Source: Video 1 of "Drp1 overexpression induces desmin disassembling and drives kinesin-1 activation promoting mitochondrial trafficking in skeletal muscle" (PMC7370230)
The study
The authors use mice that overexpress Drp1, a protein that mediates mitochondrial fission, specifically in skeletal muscle (Drp/MC mice). They ask whether and how the amount of Drp1 affects the position and transport of mitochondria in muscle fibres.

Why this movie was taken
To follow mitochondria over time in living muscle. Both genotypes were crossed with PhAM mice, which carry photo-activatable (photoconvertible) mitochondria. A 405 nm laser converted the mitochondria in a chosen region: unconverted mitochondria are green, converted ones red. Upper panel: WT/PhAM; lower panel: Drp/MC/PhAM. The tissue is tibialis anterior muscle, kept at 37 °C and 5% CO2; the text gives the age as postnatal day 25. Spinning-disk confocal, 60x oil objective, one image every 2 s for 10 min (300 frames in the file). The red area is already present in the first frame. No clock or scale bar is visible in the first and last frames.

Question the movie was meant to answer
Do mitochondria move or change position over 10 min, and does this differ between the two genotypes?

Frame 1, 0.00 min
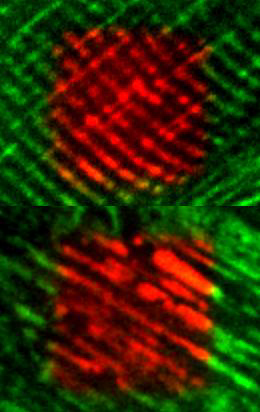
Each muscle fibre is packed with contractile myofibrils, and its mitochondria sit in the narrow spaces between them, supplying ATP close to myosin and the calcium pumps. In mature mammalian muscle, many lie in pairs beside the Z-lines, with others forming columns along the fibre. Drp1 assembles on the outer membrane and constricts mitochondria until they divide. PhAM mice carry the photoconvertible protein Dendra2 in the mitochondrial matrix, so converting one patch marks a starting population. Converted signal appearing outside it would indicate transport, or matrix exchange through fusion.

At the start, wild-type mitochondria form a fine lattice of small elements in regular rows crossed by thin strands, as expected if sarcomeres set their positions. In the Drp1-overexpressing muscle that lattice is largely missing: mitochondria form parallel columns, probably along the fibre, some swelling into thick masses. Mitochondria along the fibre axis are normal in young mouse muscle before postnatal remodelling, and adult muscle of this strain lacks most inner mitochondria and contains some swollen ones (PMC4669802). The columns may therefore be an immature layout that persisted, and the masses could be clusters or swollen single mitochondria. Columns crossing the patch edge change abruptly from converted to unconverted, whereas Dendra2 would spread quickly through one continuous matrix, so they probably contain separate compartments. Partial conversion at the beam edge could also give mixed signal. Movement cannot yet be judged.

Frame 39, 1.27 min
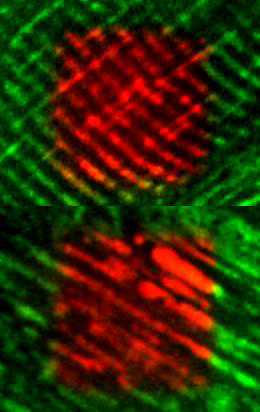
Mitochondria in both genotypes hold their places over this first 76 s. The wild-type lattice keeps its rows, and the thick masses and columns in the Drp1-overexpressing fibres keep their shape and spacing. The slight shift is shared by neighbouring mitochondria, so it is tissue drift rather than transport, and small changes in the wild-type cross-strands fit a slight focus change. Such stillness is expected in muscle, where myofibrils leave little room and, from other work, tethers to the sarcoplasmic reticulum and desmin filaments hold mitochondria in place.

The converted/unconverted border also stays sharp in the Drp1 columns, including at the unconverted tip of the largest mass. Free matrix protein usually spreads across a continuous mitochondrion within seconds, so this strengthens the case that these columns contain separate mitochondria, or at least compartments that are not exchanging matrix. No fission, fusion or crossing of the border is visible, though slower exchange could still emerge.

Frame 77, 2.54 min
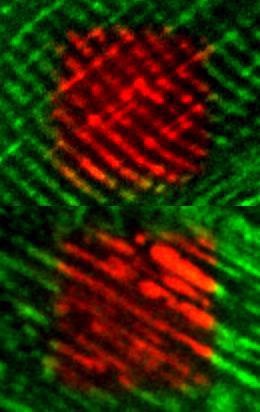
Mitochondria in both genotypes stay anchored over this second interval of about 76 s: none leaves its row or column, and no converted mitochondrion appears beyond the patch. Stillness over two and a half minutes argues against frequent long-range transport in either muscle, although rare or slower moves remain possible.

In the wild-type fibre, a thin strand crossing between rows near the patch centre stands out slightly more than before. It already had the same ends and length at the start, so this is an existing thin mitochondrion or tubule seen more clearly, not one that has grown.

The clearer change is in the Drp1-overexpressing fibre. The largest mass shows a faint waist on the flank away from its neighbour, its inner end reaches about 0.5 µm further than at the start (taking the wild-type row spacing as a 2 µm sarcomere), and the gap to its neighbour begins to fill. Its unconverted tip has stayed in place. This could be slow reshaping or a different depth of the same mass coming into view, and the waist is too slight to call fission. The tip still has not visibly mixed with the converted part, so the case for separate matrix compartments holds.

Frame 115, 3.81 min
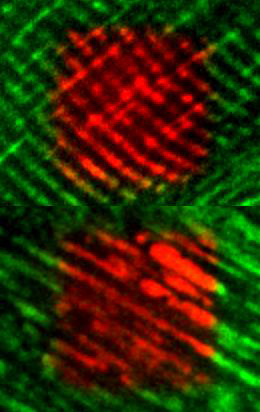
Mitochondria in both genotypes remain anchored through nearly four minutes: the wild-type rows and the Drp1 columns keep their order, most of their shift is shared by the whole field, and no converted mitochondrion leaves the patch. The wild-type cross-strand keeps its ends and length while becoming gradually clearer, which favours a slow focus change over growth.

In the Drp1-overexpressing fibre, the waist in the largest mass persists on one flank at about a quarter of a micrometre deep and hardly changes in this interval, so fission is not visibly advancing. In cultured cells, a Drp1-driven constriction typically completes within tens of seconds to a few minutes. Excess Drp1 therefore does not mean visibly constant division here, since the protein must also be recruited and activated at the membrane. The gap between this mass and its neighbour goes on filling slowly, through approach, reshaping or a change in the depth being seen. The altered layout as a whole was probably built up earlier, during fibre growth. The mass's unconverted tip still has not mixed with its converted part.

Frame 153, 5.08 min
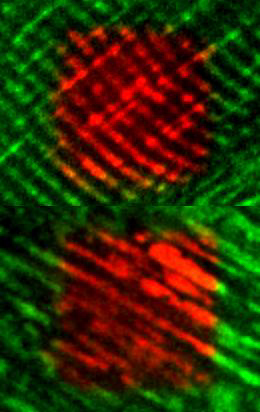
Mitochondria in both genotypes are still anchored halfway through the recording, with no visible transport or completed division or fusion in this interval. The wild-type rows and the Drp1 columns keep their order, and most of the small shift is shared by neighbours. The Drp1 muscle differs in where its mitochondria sit, without showing directed transport on this timescale.

The wild-type cross-strand near the patch centre stays in one place and gains no length; it grows slowly brighter and more even, so it is probably an existing thin mitochondrion or tubule moving into focus.

The mixed-signal rim around the wild-type patch has not widened, so net matrix exchange with unconverted neighbours is too slow to see here. From other work, mitochondria in mouse limb muscle do not travel but can send out thin nanotunnels that fuse with neighbours, in nearly 80% of 30-minute recordings of a small area (PMC3962456), so exchange could still be missed.

In the Drp1-overexpressing fibre, the largest mass keeps its distinct unconverted tip while its gap to the neighbour narrows further. At the patch edge beyond it, a strand brightens equally in converted and unconverted signal, as expected if it is coming into focus rather than mixing.

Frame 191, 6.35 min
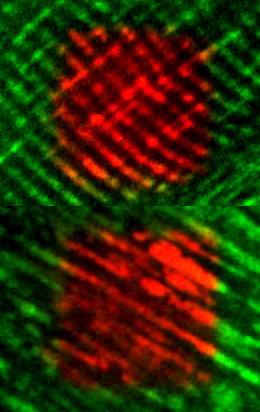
Mitochondria in both genotypes remain anchored past six minutes, with no transport and no division or fusion that can be established. In the wild-type fibre, the cross-strand near the patch centre is slightly more even along its length than before, with no sign of a tubule breaking up.

The Drp1-overexpressing fibre changes more. After a small step in its whole field at about 5.2-5.4 min, a round mitochondrion beside the inner end of the largest mass dims, and the narrow link joining a neighbouring round mass to its column fades by about a quarter. The gap between the largest mass and its neighbour is now only a faint line, with roughly four-fifths of the brightness beside it. Meanwhile the mixed strand at the patch edge keeps brightening. Some mitochondria fading while others appear, starting with a step of the whole field, fits a shift in depth better than several separate fissions and fusions, though local reshaping is not excluded.

The unconverted tip is smaller but still distinct. The muscle shows no contraction either, so this describes resting fibres; the movie cannot say whether activity would shift these mitochondria.

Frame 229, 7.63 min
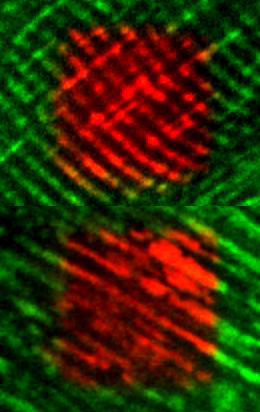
Mitochondria in both genotypes stay in their rows and columns past seven and a half minutes, with no transport and no clear division or fusion. In the wild-type fibre, the cross-strand keeps its place and ends and goes on becoming brighter and more even, as expected for a continuous thin mitochondrion or tubule entering focus.

The wild-type strand that crosses the patch edge also keeps its order of converted, mixed and unconverted segments. The unconverted segment gains no converted signal, so outward matrix exchange along this strand is not visible, and the sharp borders in the Drp1 columns cannot by themselves be credited to excess fission. Strands in both muscles are probably chains of separate mitochondria lined up end to end.

In the Drp1-overexpressing fibre, the round mitochondrion beside the largest mass dims further and spreads out, and the mass's unconverted tip shrinks. Converted signal in the tip falls as well, whereas mixing with the converted part would raise it, so the tip is more likely leaving focus than exchanging matrix. The waist of the mass remains on one flank without completing a division. What separates the genotypes is arrangement and these slow local changes, not visible transport.

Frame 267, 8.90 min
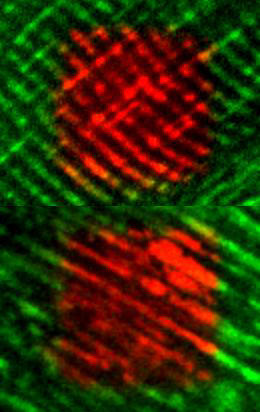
Mitochondria in both genotypes stay anchored to nearly nine minutes, again without visible transport or clear division or fusion. The wild-type cross-strand keeps the same ends and remains thin and unbroken, while the mixed-signal rim is no wider. In the Drp1-overexpressing fibre, the largest mass keeps its waisted outline. The round mitochondrion beside it has nearly faded from view without a track leading away, and the unconverted tip dims further without gaining converted signal; both fit mitochondria slipping out of the focal plane better than travel or mixing.

The stillness does not look like that of dying tissue. Injured fibres commonly hypercontract and their mitochondria swell and round up, yet here the rows and columns keep their spacing and the thick masses, present from the start, do not round up. That is only indirect evidence of health, because matrix Dendra2 reports neither membrane potential nor ATP production.

This movie compares one patch per genotype, and imaging depth or fibre type could contribute to the different layouts. Other work on the same strain supports a Drp1 effect, since its postnatal mitochondrial remodelling is impaired (PMC4669802); that acts over days of growth, beyond what these minutes can show.

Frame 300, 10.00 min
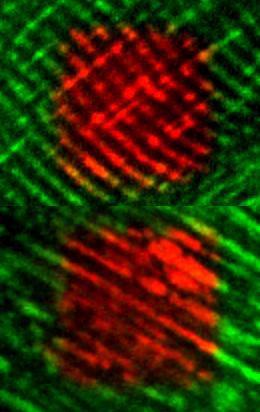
Mitochondria in both genotypes finish the ten minutes in the rows and columns where they began, with no visible transport in this last interval. The wild-type cross-strand is steady in brightness, place and length. In the Drp1-overexpressing fibre the columns hold, but the waist of the largest mass is a little deeper, about 0.4 µm on one flank, and the link between the nearby round mass and its column dims again, to about half its starting brightness. This is the best candidate for a separation, yet the adjoining column fades too, so fission cannot be told from a depth change.

The movie's answer is therefore that resting mitochondria are not visibly transported in either muscle. Once whole-field drift is set aside, the Drp1 field still changes more: typical local shifts over ten minutes are about 0.2 µm, against 0.1 µm or less in wild type (taking the wild-type rows as 2 µm sarcomeres). Focus and tissue deformation probably explain much of this. If Drp1 alters the layout, it probably acts while fibres grow.

The rims rule out extensive outward exchange during the recording, but conversion came before the first frame, so some mixing could already have happened. Moves in depth, or smaller than the optical resolution, would go unseen.

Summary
Muscle fibres hold mitochondria in narrow spaces between myofibrils, where the sarcomeres probably set their positions. In the wild-type fibre they form a regular lattice of rows and cross-strands; in the Drp1-overexpressing muscle they form columns, some swollen into thick masses. Both layouts were present at 0.00 min and persisted to 10.00 min, while each whole field drifted by somewhat less than 1 µm (taking the wild-type row spacing as a 2 µm sarcomere).

Local appearance changed slowly, and more in the Drp1 muscle. A wild-type cross-strand, present from the start, grew steadily clearer without lengthening. In the Drp1 muscle, the largest mass extended by about 1 µm at its inner end, its waist deepened on one flank, and the gap to its neighbour filled. A round mitochondrion beside it faded from about 5 min and was almost gone by 9 min, and a link between another mass and its column lost about half its brightness. Meanwhile a mixed strand at the patch edge brightened equally in converted and unconverted signal. Fading in some places and appearance in others fits focus drift, but local remodelling cannot be excluded. I saw no clear fission, fusion or transport.

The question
Over 10 min, mitochondria showed no visible long-range movement in either genotype. Comparing 0.00, 5.08 and 10.00 min shows this best: rows and columns stay in order, and no converted mitochondrion appears well outside its patch.

Smaller displacements do differ. With whole-field drift removed, typical local shifts were about 0.2 µm in the Drp1 muscle and 0.1 µm or less in wild type, and the Drp1 image lost more of its resemblance to the start. This agrees in direction with the paper's own caption, which reads the movie as increased movement in Drp1 muscle. But the change was concentrated near the upper and lower-left parts of the Drp1 field, where mitochondria also entered or left focus, and shifts along a smooth column are hard to measure. In the paper's cultured myotubes, by contrast, mitochondria plainly change shape and relative position within 10 min.

The movie answers the question partly. It argues against frequent transport in these two patches, and it shows more local change with extra Drp1 but cannot separate true movement from depth drift. One patch per genotype cannot establish a genotype effect. The different layouts fit other work in which postnatal remodelling is impaired in this strain (PMC4669802), so Drp1 probably affects positioning over days of growth.

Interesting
First, strands crossing the patch edge keep abrupt converted-to-unconverted borders in both genotypes, and no converted signal spreads outward. The unconverted tip of the largest Drp1 mass dims without gaining converted signal, which argues against mixing there. They are probably chains of separate mitochondria, or compartments with little exchange. I am moderately confident, since exchange before the first frame is unknown. Nanotunnel fusion is common in another mouse muscle (PMC3962456), so its absence may reflect resolution. Photobleaching within single strands, followed by electron microscopy of the same place, would test this.

Second, the thick Drp1 masses could be clusters of small mitochondria or enlarged single ones. The one-sided waist is compatible with clusters, but swollen mitochondria are reported in adults of this strain (PMC4669802), so I have no strong preference. Outer-membrane labelling with super-resolution imaging, or serial-section electron microscopy, would distinguish them.

Third, the fading link between the round mass and its column could be a slow separation or a depth change. Confidence in fission is low because nearby mitochondria fade too. Fast z-stacks with a myofibril or Z-line marker would tell whether the Drp1 masses truly move or remodel, and repeating them in many fibres would test the genotype difference.

